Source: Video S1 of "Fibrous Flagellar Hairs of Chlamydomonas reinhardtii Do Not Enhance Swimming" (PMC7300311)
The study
The authors compare the green alga's swimming, flagellar beating and surrounding flows in three strains: wild-type cc125, cell-wall-deficient cw15, and mstg, a cw15-derived mutant lacking mastigonemes (nanometre-thin hairs on the flagella). C. reinhardtii swims with two anterior flagella.

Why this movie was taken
It belongs to the free-swimming recordings, used to measure speed, beat frequency and heading, and to inspect how the two flagella beat. One unlabelled, unheld cell is filmed by light microscopy (60x water immersion) in minimal medium in a flow chamber, about 100 µm above the bottom. The strain is not stated. Single grey-scale panel, no fluorescent marker. Free-swimming recordings were made at 301 frames per second and 0.1 µm per pixel; whether this file keeps that scale is not stated. Playback is slowed 30 times. No clock or scale bar is visible in the first and last frames.

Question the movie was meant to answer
How do the two flagella beat relative to each other, and how do the cell's position and heading behave meanwhile?

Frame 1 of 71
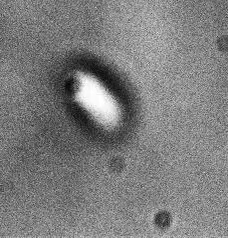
A single Chlamydomonas cell hangs free in the medium, propelled by two flagella that emerge side by side from its anterior pole. In this species dynein motors slide the nine doublet microtubules of each flagellum against one another, and the sliding is converted into bending. During a breaststroke, both flagella sweep back extended, then return curled close to the body. At this scale viscosity abolishes coasting, so the cell gains ground only because the power stroke pushes more water than the recovery stroke. Beats typically run near 50 per second, so about six frames should cover one cycle at 301 frames per second. The two flagella are not equivalent: the one nearer the eyespot (cis) and its partner (trans) have different intrinsic rates, and lapses in their synchrony can turn the cell. The study asks whether mastigonemes add to thrust; this cell's strain is unknown.

The body is elongated, with a clear long axis, but it lies out of focus and refracts light into a bright core and dark rim. Neither flagellum can be resolved, so beat phase is unreadable and a still cannot give heading. The dark notch at one end does not mark the flagellar pole: it matches the other dark discs scattered over the field, which are specks in the optics rather than parts of the cell.

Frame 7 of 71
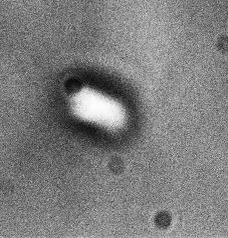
The cell goes through one short slip and one advance, and it rocks as it does so. Its body slides along the long axis by about a seventh of the core's length to frame 5, then moves the opposite way by nearly a third in two frames, for a small net gain. The axis first swings roughly 10° one way, up to frame 4, then reverses by about 30° within two frames. Without inertia, a turn this fast must come from torque applied at that moment: Brownian rotation of a cell this size is far too weak, and the normal body roll, about 1–2 turns per second in other work (PMC7617974), is too slow.

The to-and-fro along the axis is what alternating power and recovery strokes would give. Two mirror-image strokes would not turn the body as well, so the flagella are probably driving unequally or out of step for part of the beat. Out-of-plane tilt could contribute, and neither the flagella nor the anterior end can yet be identified.

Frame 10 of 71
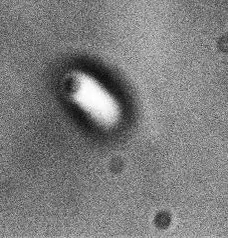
The cell now slides back the way it came, as expected if its flagella have passed from one phase of the beat to the other. Its long axis swings back by about 20°, most of it in the single step to frame 8, and the turn then nearly stops. Over the next two frames the centre moves by roughly a fifth of the core's length, mainly along the long axis, with some sideways drift. This movement is opposite in direction to the advance at frames 5–8 and somewhat slower per frame.

Because nothing coasts at this scale, the flagella must be supplying this push as it happens. If the faster movement was a power stroke, this is the backward slip of a recovery stroke, and the end that led the earlier advance is anterior. The strokes seem better matched now, since the body slides with little turning, so any mismatch is probably confined to part of a beat. The flagella still cannot be seen to decide.

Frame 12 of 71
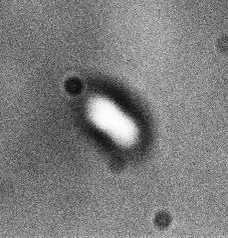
The cell reverses again and surges the other way, probably on a power stroke with both flagella pushing at once. It moves almost straight along its long axis, covering about half the core's length in two frames, more than twice the pace of the preceding slide and opposite to it. The second step is the larger, while the axis turns only a few degrees. Without inertia, rising speed means rising force, and so little turning suggests that the two flagella's torques nearly cancel.

The contrast identifies the strokes. A slow slide one way and a fast, larger one the other way is the pattern expected of recovery and power strokes, so the end now leading is probably anterior. If the body is about 10 µm long and each frame lasts 3.3 ms, the surge runs at several hundred µm per second, a plausible within-beat peak. In other work, backward force occupies about 40% of each beat (PMC7014799). The advances begin at frames 5 and 10, five frames apart, which would be about 60 beats per second. The flagella remain unresolved.

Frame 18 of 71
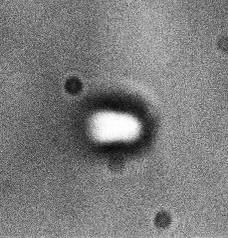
The cell slips back on a recovery stroke, then swings round hard during the next advance, as expected if its two flagella drive unequally. After a last small advance to frame 13, it retreats along its axis by about an eighth of the core's length over two frames, much slower than the surge before it. It then moves forward again by a similar distance to frame 17. The same end leads each of the faster movements, so that end is probably anterior.

The axis meanwhile creeps about 10° one way during the slip, then reverses by roughly 50° in three frames, largely during the advance. Such a turn needs active torque, so one flagellum is probably outpulling the other or pulling before it. However, the presumed posterior end sweeps farther than the anterior, which a push at the front alone would not readily explain. The core also shortens and broadens, so tilt or roll may contribute.

The advances now begin at frames 5, 10 and 15. This five-frame spacing, about 60 per second, is a normal beat rate, and the swings reverse on much the same schedule, so the rocking is probably tied to the beat.

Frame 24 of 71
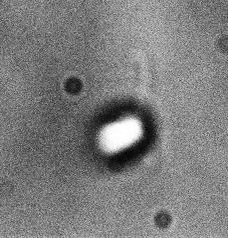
The flagella appear for the first time, out of step, and the cell swings back and forth as they pull in turn. The body turns roughly 20° one way by frame 20, holds that heading for a frame, reverses by about 55° in two frames, and then eases back slightly. The centre ends only about a fifth of the core's length away, much of it sideways.

Faint defocused flagella flank the leading end, which supports its being anterior. One flagellum, call it the first, is bent at frame 19 and extended at 20, then hooked at 23 and extended again at 24: a repeat in four frames, about 75 per second. Its partner is still curled at frame 20, when the first is already extended. The large swing then carries the anterior end toward the first flagellum's side, as a power stroke by the partner at frames 21–23 would do, although the partner is hidden then. The rocking is probably caused by such staggered strokes within each beat.

The posterior end again sweeps farther. Extended flagella would add drag at the front and shift the pivot forward, which might explain this, though tilt could contribute.

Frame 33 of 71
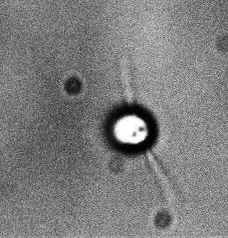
The two flagella pull in turn, each stroke swinging the cell away from its own side, until they come nearly into step and the rocking fades. After the first flagellum extends at frame 24, the body turns about 45° away from it by frame 26. The partner then uncurls from a hook (25) to full extension (27), and the body turns back by about 50° by frame 28. The first flagellum extends at 28, and a weaker turn of about 35° follows by frame 31. By frame 33 both reach out together on opposite sides, with almost no further turning. Tilt may exaggerate the angles, but the order of strokes and turns fits unequal pulling well.

The rates differ too. The first flagellum's hooks recur about four frames apart (19, 23, 27, 31), near 75 per second, and its partner's about five apart (20, 25, 30), near 60. The first thus gains on its partner, probably as a phase slip, though defocus leaves some phases uncertain.

Meanwhile the body shortens to a nearly round outline, so the long axis is tipping toward the optical axis, and the flagella confirm which end is anterior. Two dark spots now show within the body, possibly flagellar bases or contractile vacuoles.

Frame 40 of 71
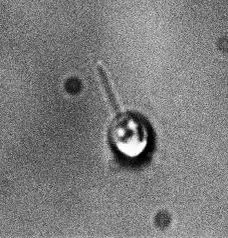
The two flagella beat in step for part of a beat and then slip apart, and the cell turns as they do. While the body stays round, viewed almost end-on, both flagella are extended at frame 33, shrink to bright dots at 34 and curl into short hooks on opposite sides at 35, as in a synchronous breaststroke. The first flagellum already leads at 36, half extended while its partner is still a dot. Both are out at 37, but by 38 the first has folded to a dot while its partner only now reaches full length. The first goes on to a hook (39) and extension (40). Its partner stays extended through 39, then disappears from view.

This is probably a phase slip, although tilt could hide part of a flagellum. In other work the trans flagellum beats about 30% faster during a slip while cis keeps its rhythm (PMC3973360); the first flagellum behaves like trans, but no eyespot shows which it is. It is extended at 33, 37 and 40, a repeat of three to four frames.

The body tips back toward the image plane between frames 38 and 39, exposing grainy contents in its presumed anterior half. Unequal drive would explain that turn, but the order is too close to prove cause. Progress along the optical axis would be invisible.

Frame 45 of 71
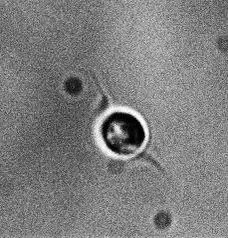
The two flagella fall back into step, and their joint strokes probably now drive the cell along the optical axis. The first flagellum passes from extension (40) through a basal dot (41) and a hook (42–43) to extension again (44). Its partner, hidden at frame 40, reappears as a stub and spot opposite, and both are extended at 44. Since both were last out together at frame 33, the first has completed three beats and its partner probably two in 37 ms, about 80 against 55 per second. One extra beat by the faster flagellum thus restores synchrony, as in a phase slip, although tilt hid part of the partner's path.

The body tips back to nearly end-on by frame 42, and the line through the two flagella comes out turned by roughly 20° from its direction at 38. The cell has therefore rolled, tilted or both during the slip.

The body's contrast supports axial motion: its core is uniformly bright around recovery (43), grainy at extension (44), and reversed one frame later, as if the cell crossed focus on a power stroke. A backward slip could explain the brightening before it. The graininess at frames 39–40 may therefore be partly focus.

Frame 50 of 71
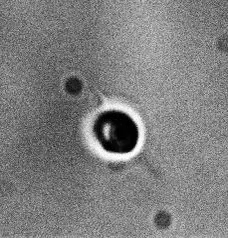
The two flagella now beat in step, ratcheting the cell forward along the optical axis: one slip back, then a larger advance. Both fold from extension (45) into hooks against the body at 46, and both are faintly extended again at 50. Meanwhile the body's core brightens and its halo thins through 48, retracing the focal change of the previous thrust. It then darkens again within two frames, ending beyond its state at 45. The slower, smaller excursion fits a recovery slip and the faster, larger one a power stroke.

A small sideways drift reverses at the same moment, roughly a tenth of the core's width one way and a fifth back, as expected if the axis is slightly tilted. This supports real movement rather than body roll altering contrast.

The body stays round without a marked swing, so matched strokes here go with steady heading. The cycle lasts about five frames, near 60 per second. The first flagellum, which had fitted three beats into the 11 frames before this, has therefore slowed to nearly its partner's pace.

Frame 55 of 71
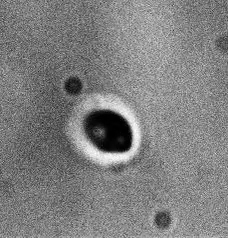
The flagella carry the cell through another slip and advance, with the advance now tipping slightly out of the optical axis. Over frames 50–53 the body drifts back by nearly a fifth of the core's width, and its halo thins while granular contents reappear. Both changes then reverse in two frames, with a return of about a third and a much broader halo at 55. A slow loss followed by a fast, larger gain again fits recovery and power strokes, and shows how uneven strokes yield net progress without coasting.

The turning points at 48 and 53 put the cycle at five frames, supporting about 60 per second and steady beating since the slip. The body is again elongated along its sideways path at 55, so tilt probably explains the larger visible step.

One flagellum is faintly extended at 54, as the advance begins, but its partner is not visible. Synchrony is therefore inferred only from the modest turning, and a small mismatch could have caused the tilt.

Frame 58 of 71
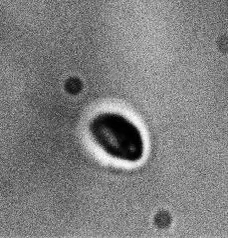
The cell is probably in the recovery part of its beat, slipping back while its body tips further toward the image plane. Its centre moves along the visible long axis by nearly a fifth of the core's length in three frames, slowly at first and then faster, but still slower per frame than the preceding advance. The halo narrows and internal granules sharpen, as in the earlier slips, and the timing fits a roughly five-frame cycle. A faint dark smear beyond the trailing end at frames 57–58 could be a defocused flagellum, which would make this motion backward, but it is too indistinct to settle direction or synchrony.

The core lengthens and narrows, mainly by frame 57, with little in-plane turn. The turning is therefore mostly out of plane, and some of the apparent displacement at first is the leading end coming into view. Slightly unequal flagellar drive could produce the tip, as could strokes whose planes are not quite aligned.

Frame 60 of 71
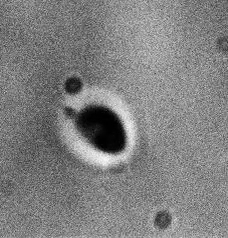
The flagella have switched from recovery to a power stroke, and the cell now swims anterior end first. Its body reverses the slip at frame 58 and advances by about a third of the core's length in two frames, more than twice as fast as it slipped back. The halo broadens and the granules blur again, as in earlier advances, so part of the motion is probably still along the optical axis.

A faint streak reaches forward from the leading end at frame 59. At 60 only a short dark stub remains there, probably the base of one flagellum or of both overlapping. This fits a flagellum extended at the start of its sweep, and supports the previous movement being backward, which I had left undecided.

Turning points at 48, 53 and 58 extend the five-frame rhythm, near 60 beats per second. The long axis turns only slightly, suggesting roughly balanced drive, but the two flagella cannot be separated to test synchrony.

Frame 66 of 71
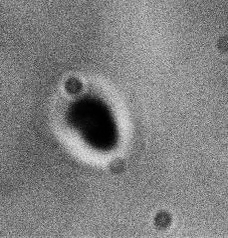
The flagella take the cell through one more slip and advance, still anterior end first. After a pause at frame 61, the body slides back by about a sixth of its core's length to frame 63, then advances by about a third, with the biggest step between 64 and 65. The halo and granules follow the same cycle: sharper during the slip, broad and blurred during the thrust, so some motion is probably still along the optical axis.

The reversal at 63 is the fourth in a row at five-frame spacing, which strengthens the case for steady beating near 60 per second.

Heading is less steady. The axis holds through the slip, then turns roughly 10° during the thrust. A faint smear beside the anterior end at frame 65, on the flank the cell turns away from, could be a defocused flagellum. A stronger pull on that side would turn the cell this way, but its partner is unseen, and tilt or roll could also contribute.

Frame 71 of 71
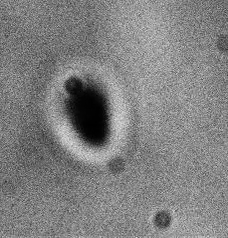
The flagella complete one more slip-and-advance cycle, and the thrust again turns the cell. The body slides back by about an eighth of its core's length to frame 68, then advances by nearly a third, fastest between 69 and 70, while the halo again narrows during the slip and broadens during the thrust. This is the fifth successive reversal at five-frame spacing, so the beat near 60 per second has held since the slip. The net gain is about a fifth of the core's length; if the core is 8–10 µm long, that is roughly 100 µm per second in projection, a plausible swimming speed.

The axis changes little on balance during the slip, then turns about 15–20° during the thrust, the same way as in the previous thrust. A small, repeated imbalance between the flagella, or beat planes that are not aligned, could cause this without loss of synchrony. Neither flagellum is visible here, so synchrony now is inferred; the direct evidence for it, and for its loss, lies in the earlier frames where both flagella could be followed.

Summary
Dynein-driven bending of two anterior flagella moves this *Chlamydomonas* cell. With no coasting, it gains ground only because power strokes outdo recovery strokes. Times assume 301 frames per second with no frames dropped.

The cell slips and advances with the beat from the start: advances begin at about frames 5, 10, 15 and 20, near 60 per second. In the first 100 ms it also rocks, by up to about 55° in two frames. Once the flagella become visible (frame 19, 60 ms) they are out of step, and each stroke swings the cell away from its own side. They come into step at 106–113 ms (frames 33–35), as the body tips end-on, slip apart from 116 ms (frame 36) and are together again at 143 ms (frame 44).

From 146 ms the body's contrast is reversed, as if the cell had crossed focus. Slips and advances continue, reversing at frames 48, 53, 58, 63 and 68, about 60 beats per second. By the end (233 ms) the body lies nearer the image plane and swims anterior first.

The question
The movie answers it partly. One flagellum beats faster than the other for much of frames 19–44. Its hooks recur about every four frames (75 per second), its partner's every five to six (about 55–60). From frame 33 to 44 the faster completes three beats and the slower probably two: a phase slip. An earlier slip probably ends near frame 33, though defocus makes it less certain. Synchrony is directly visible at frames 33–35 and 44–46. Before frame 19 and after about 50 it is inferred from body motion.

Position and heading follow the strokes. In frames 1–25 the cell rocks widely yet still gains about four fifths of a core length. After frame 45, forward steps exceed backward slips and in-plane turns stay below about 20° per beat. In another recording from the same study, a cell swimming without large turns at first rocks by less than 10° per beat, so this rocking is not simply the breaststroke. One cell of unknown strain says nothing about mastigonemes.

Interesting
First, the cell's course roughly reverses. It moves over half a core length one way by frame 18, and a similar distance nearly back from frame 58 to 71. Flagella mark the leading end both before and after, so it probably swims forward throughout and turns over through the optical axis while its flagella are out of step. I am confident of the path and polarity, less of the cause: in other work, phase slips can leave a cell's course unchanged (PMC3973360). Three-dimensional tracking of many slips would test whether they cause such turns.

Second, the faster flagellum resembles trans, which in other work beats about 30% faster during a slip while cis keeps its rhythm (PMC3973360). My confidence in the unequal rates is moderate, because five frames sample each beat coarsely; which flagellum is trans is a guess. Recording above 1,000 frames per second with the eyespot visible would test it.

Third, the posterior end sweeps farther than the anterior in several of the large early turns, perhaps because extended flagella shift the pivot forward. My confidence is moderate to low, because tilt can mimic this and the later turns do not show it. Hydrodynamic modelling of side-on cells with resolved flagella would test it.

